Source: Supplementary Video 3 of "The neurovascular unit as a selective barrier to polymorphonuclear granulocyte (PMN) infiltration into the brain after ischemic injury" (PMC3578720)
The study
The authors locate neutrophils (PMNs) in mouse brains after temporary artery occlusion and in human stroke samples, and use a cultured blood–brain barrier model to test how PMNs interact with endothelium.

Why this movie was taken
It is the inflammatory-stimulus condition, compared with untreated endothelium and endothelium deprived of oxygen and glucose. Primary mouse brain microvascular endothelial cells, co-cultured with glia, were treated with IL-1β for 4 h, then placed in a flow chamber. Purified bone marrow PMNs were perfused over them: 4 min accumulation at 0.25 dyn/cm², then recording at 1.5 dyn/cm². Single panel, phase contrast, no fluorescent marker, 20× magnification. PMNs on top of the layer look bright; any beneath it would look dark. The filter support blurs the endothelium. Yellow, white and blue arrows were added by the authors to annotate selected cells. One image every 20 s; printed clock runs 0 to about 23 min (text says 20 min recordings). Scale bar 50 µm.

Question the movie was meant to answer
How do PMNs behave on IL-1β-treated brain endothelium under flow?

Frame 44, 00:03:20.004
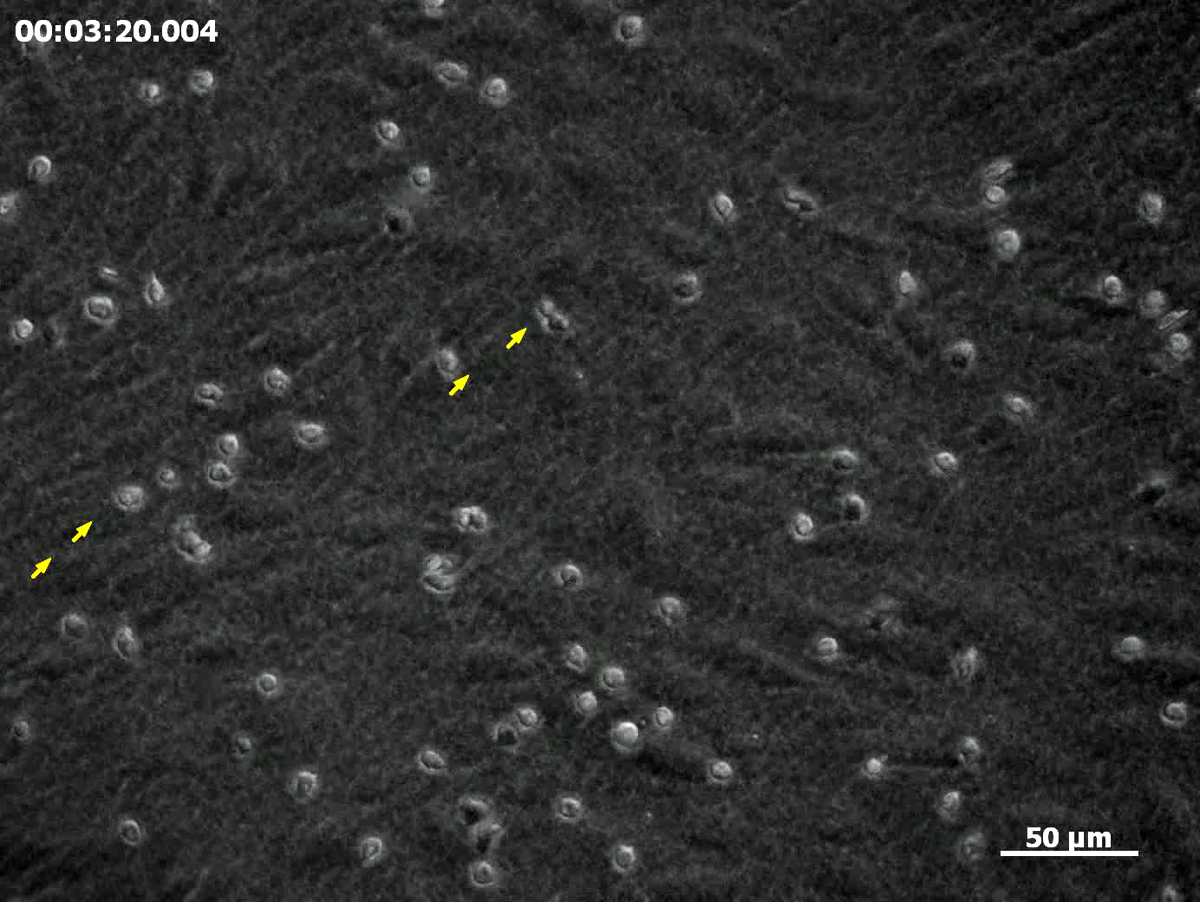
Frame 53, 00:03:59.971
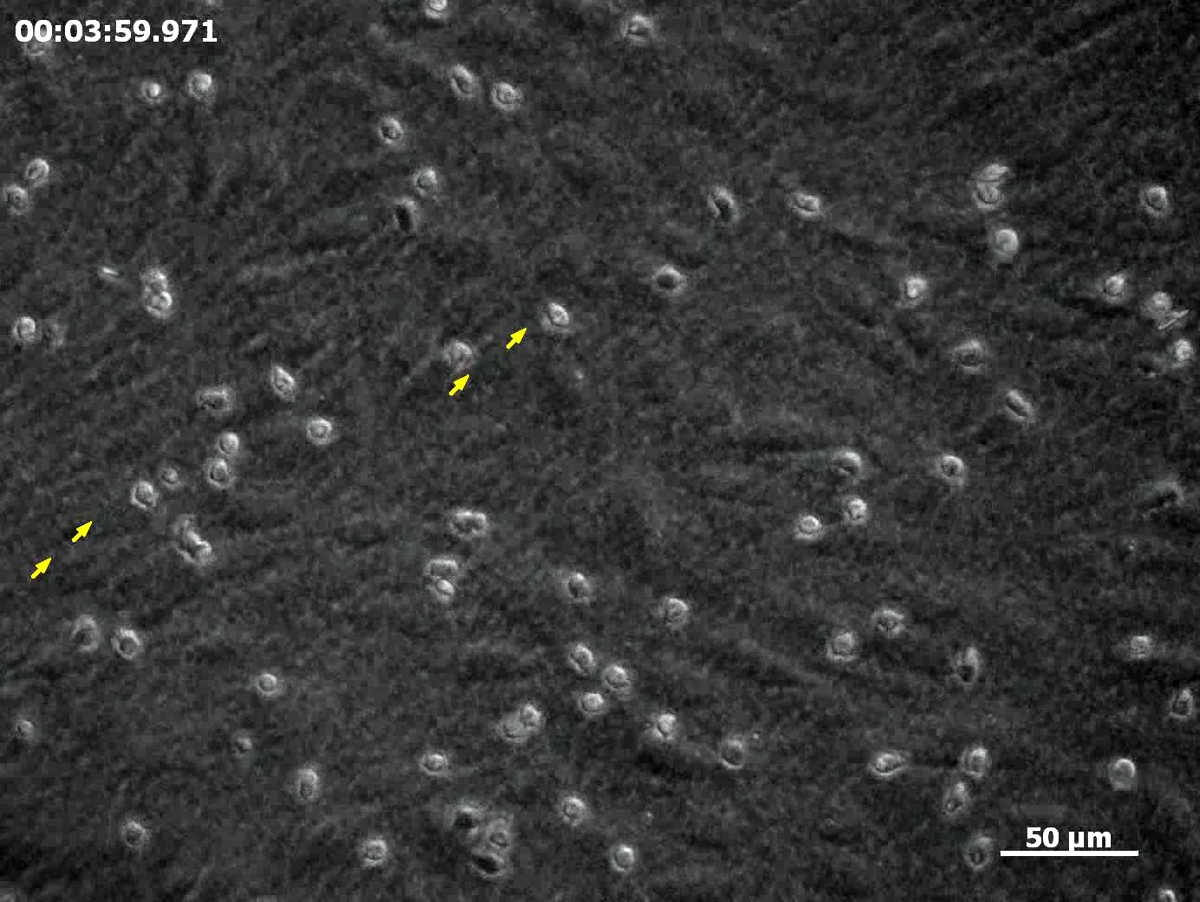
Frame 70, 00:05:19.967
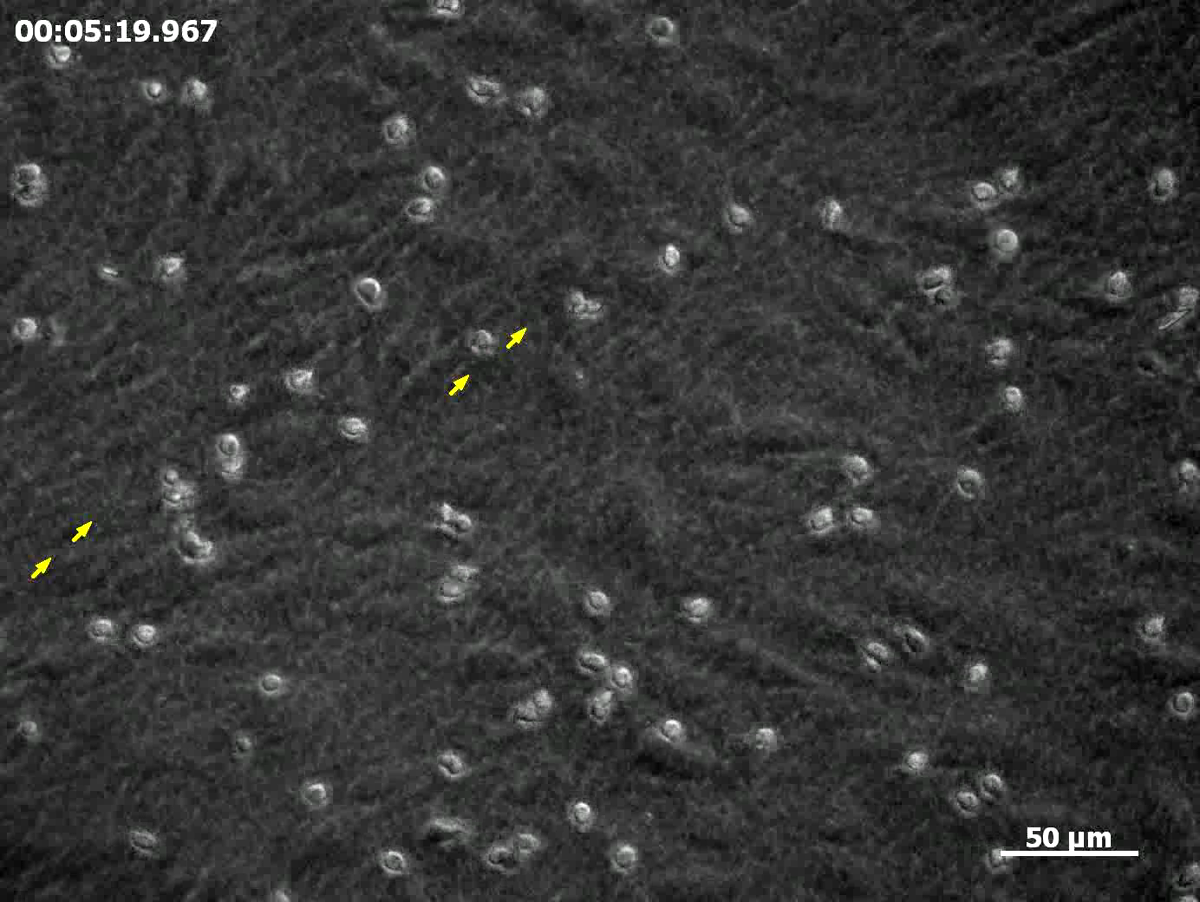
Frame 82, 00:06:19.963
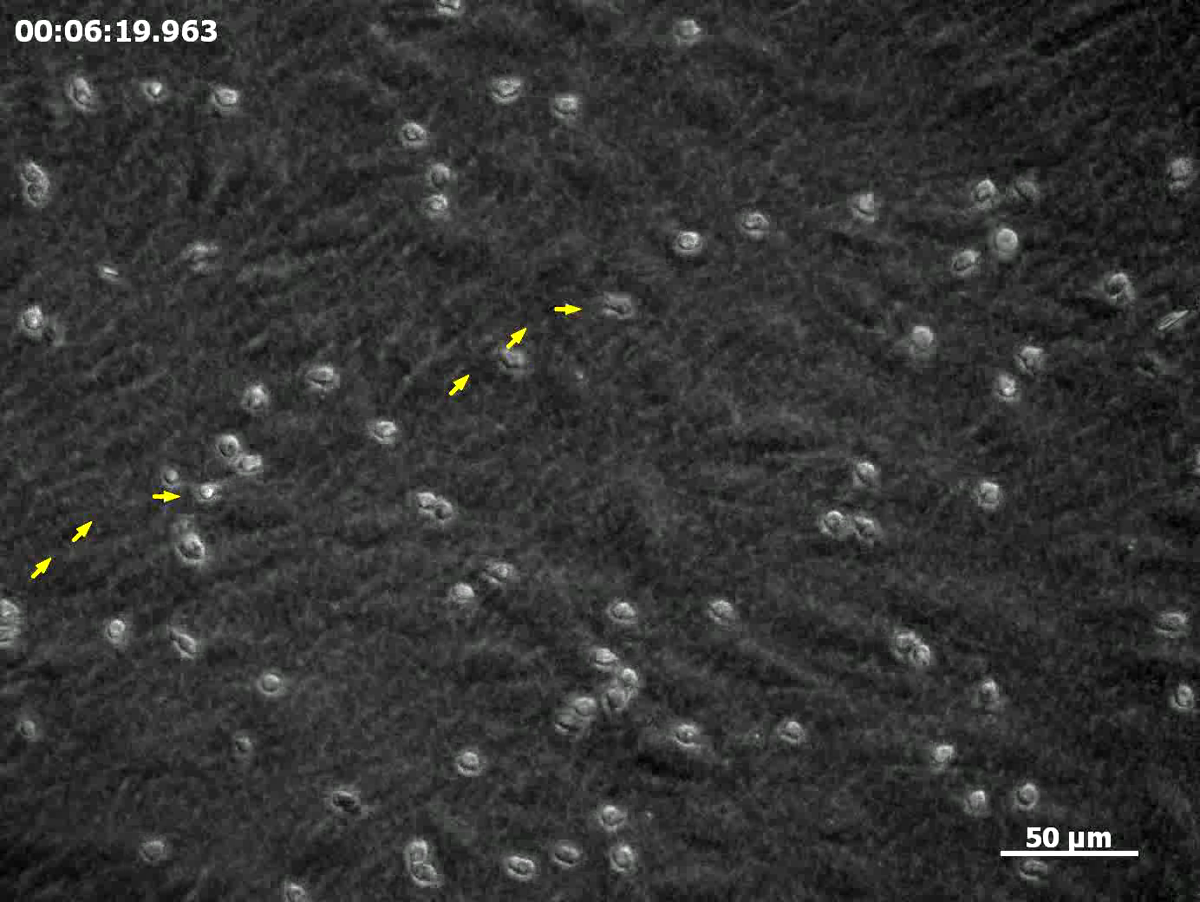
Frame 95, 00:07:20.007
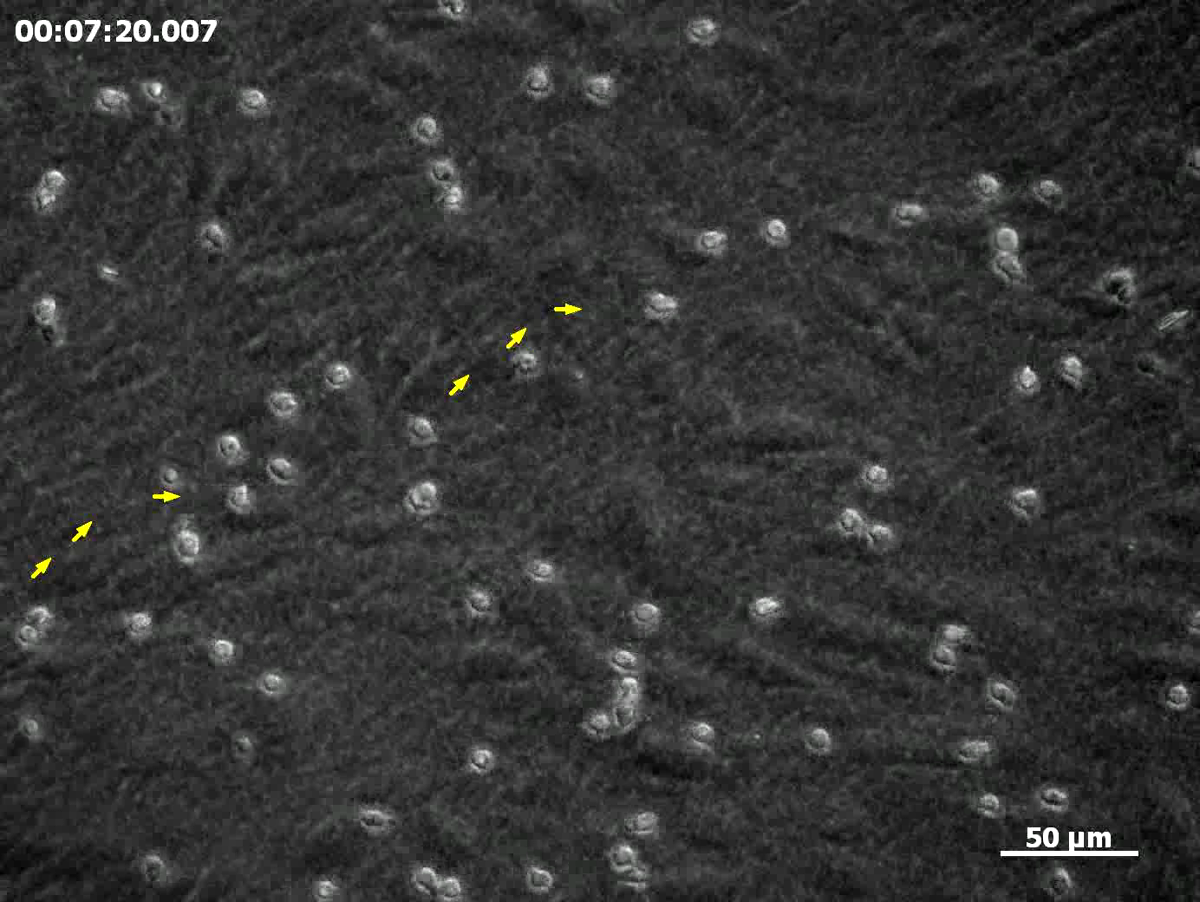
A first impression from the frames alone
A neutrophil doublet crawls upstream together for about 9 min, meets the edge arrowed cell, and two of the three then go under. The close-ups allow two cells left over from the small cluster at 1:40-2:20 to be followed as a touching, bilobed pair until 12:20. The pair moves steadily against the probable flow direction by roughly 35 µm and sideways by up to about 20 µm, near 4 µm/min, while most neighbours drift downstream. A second pair just below it separates, and its members move downstream. The upstream pair becomes the pair at the edge arrowhead. The arrowed cell arrives there from the opposite side, two of the three bright cells are lost in place by 13:00, and two dark bodies appear. Lasting upstream migration of a coupled pair under shear needs active, coordinated motility. Its end at a crossing site suggests either attraction to that site (chemokine, junction, ICAM-1 patch) or cell-cell signalling. The notes treat the pair only as a local neighbour at the end.

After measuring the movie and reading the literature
Touching neutrophil pair crawls upstream before crossing
One pair of touching neutrophils crawled together about 35 µm against the flow in ten minutes, while most cells went downstream, and stopped where one of the pair and an arriving neighbour probably, but not certainly, slipped under the vessel-wall cells.

What cannot be tested comes first. This film has no labels, no blocking condition and no second IL-1β recording, so cause and cell-cell signalling are untested. The one test available, whether upstream crawling needs a partner, went against the claim.

On IL-1β-treated brain endothelium most tracked neutrophils move with the flow (median +40 µm), as in both control movies. The direction matches the Video 1 legend.

Against that background the reported pair is real. Two touching cells are visible from the first image; a third joins briefly and leaves by frame 30. Over the next 10.0 min the pair moves 35 µm upstream in bouts, with 22 upstream and one downstream of 30 steps. The background moves less than 1 px. A tracker that treats touching cells as one object found this pair independently: it is 1 of 147 tracks with a net upstream shift above 15 µm, against 0 of 102 and 0 of 164 in the controls. The lower neighbouring pair separates and goes downstream.

The ending holds in part. The authors' arrowed cell meets the pair at about frame 160, and from frame 170 one bright cell remains, to the end. One dark body below is firm in all ten images tested. A second is clear in six images and then fades into the background. Two crossings are more likely than not, but one cell may have washed away.

The wider reading does not follow. Eight of 147 tracks make upstream excursions of at least 15 µm, and several viewed examples are lone cells; one moved about 30 µm just below the same spot. None of the five other listed close pairs here went more than 2.4 µm upstream. A shared surface cue, or one cell towing the other, explains the pair as well as coordination does. Attraction rests on one meeting in a crowded field where about 40% of neutrophils cross anyway (Fig. 4b).

The paper's Fig. 4 and the passages and legends read give proportions of behaviours but no pairs and no direction analysis. Upstream neutrophil crawling before crossing is published (PMC10503216), as is priming of crossing by earlier neutrophils (PMC10407253). What is left is a single touching pair that stayed together through a long upstream crawl, which I did not find described. It is a well-measured anecdote of a known behaviour, worth counting in larger data sets, and not evidence of a new mechanism.

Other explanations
1. Ordinary single-cell upstream excursions that happen to include a touching pair: favoured as the frame. In the main movie 8 of 147 tracks have an upstream excursion of 15 µm or more, 5 of 147 of 20 µm or more. Viewed montages show real single cells moving about 20-30 µm upstream. The pair remains the largest (39.8 µm) and longest. 
2. Shared substrate cue (endothelial border, ICAM-rich cell): plausible; a single cell moved about 30 µm upstream in 3.3 min just below this site, frames 179-221. Untested.
3. One cell crawls and tows a passive partner: not separable; about 35%.
4. Stage drift: excluded.
5. Partner exchange or relay of passing cells: about 7% after frame 60, possible before frame 30. In Video 2 a chain of cells forms and separates and looks different.
6. One large cell rather than two: about 5%; a normal bright cell remains after the other lobe goes.
7. One cell detached instead of crossing: about 30%.

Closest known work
Nearest, PMC10503216 (opened): human neutrophils on inflamed endothelium under flow; of those crawling at least 20 µm about 50% went against flow before an exit site, and ICAM-2 was needed. Same: upstream crawling before crossing at preferred sites. Differs: single tracks, different endothelium; no coupled pair in the passages read.
PMC10651737 (opened): review; neutrophils mostly go downstream on ICAM-1, upstream when Mac-1 is blocked. Single cells.
PMC10407253 (opened): adhered neutrophils prime the endothelium for later ones; notes neutrophil-neutrophil binding via L-selectin. Same: shared crossing area. No joint upstream crawl in the passages read.
PMC8437435, PMC6456621 (not opened; abstracts): preferred neutrophil exit sites.
Left as new: only that a touching pair kept contact through a 10-min upstream crawl (n = 1). No search hit described that; the search covers titles and abstracts only.

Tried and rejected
The first single-cell detector split the pair's lobes and did not return it as one track; its low upstream count is not used as absence. A merged-blob detector recovered the pair as a positive control and was run on all three movies. The close-pair detector missed the pair, so pair counts are lower bounds. The mask tracker failed at frames 38-55. One run ended before printing. Nine large excursions of the automatic list were viewed: most are real single cells, but Video 2 frames 21-77 starts with a link jump (11.6 µm), main frames 183-225 becomes a dark spot partway, and Video 2 frames 200-247 is unclear. A first dark-contrast test had no usable null and was redone. Against the reading: upstream single cells, the fading second dark body, movement in bouts, and no second upstream pair.

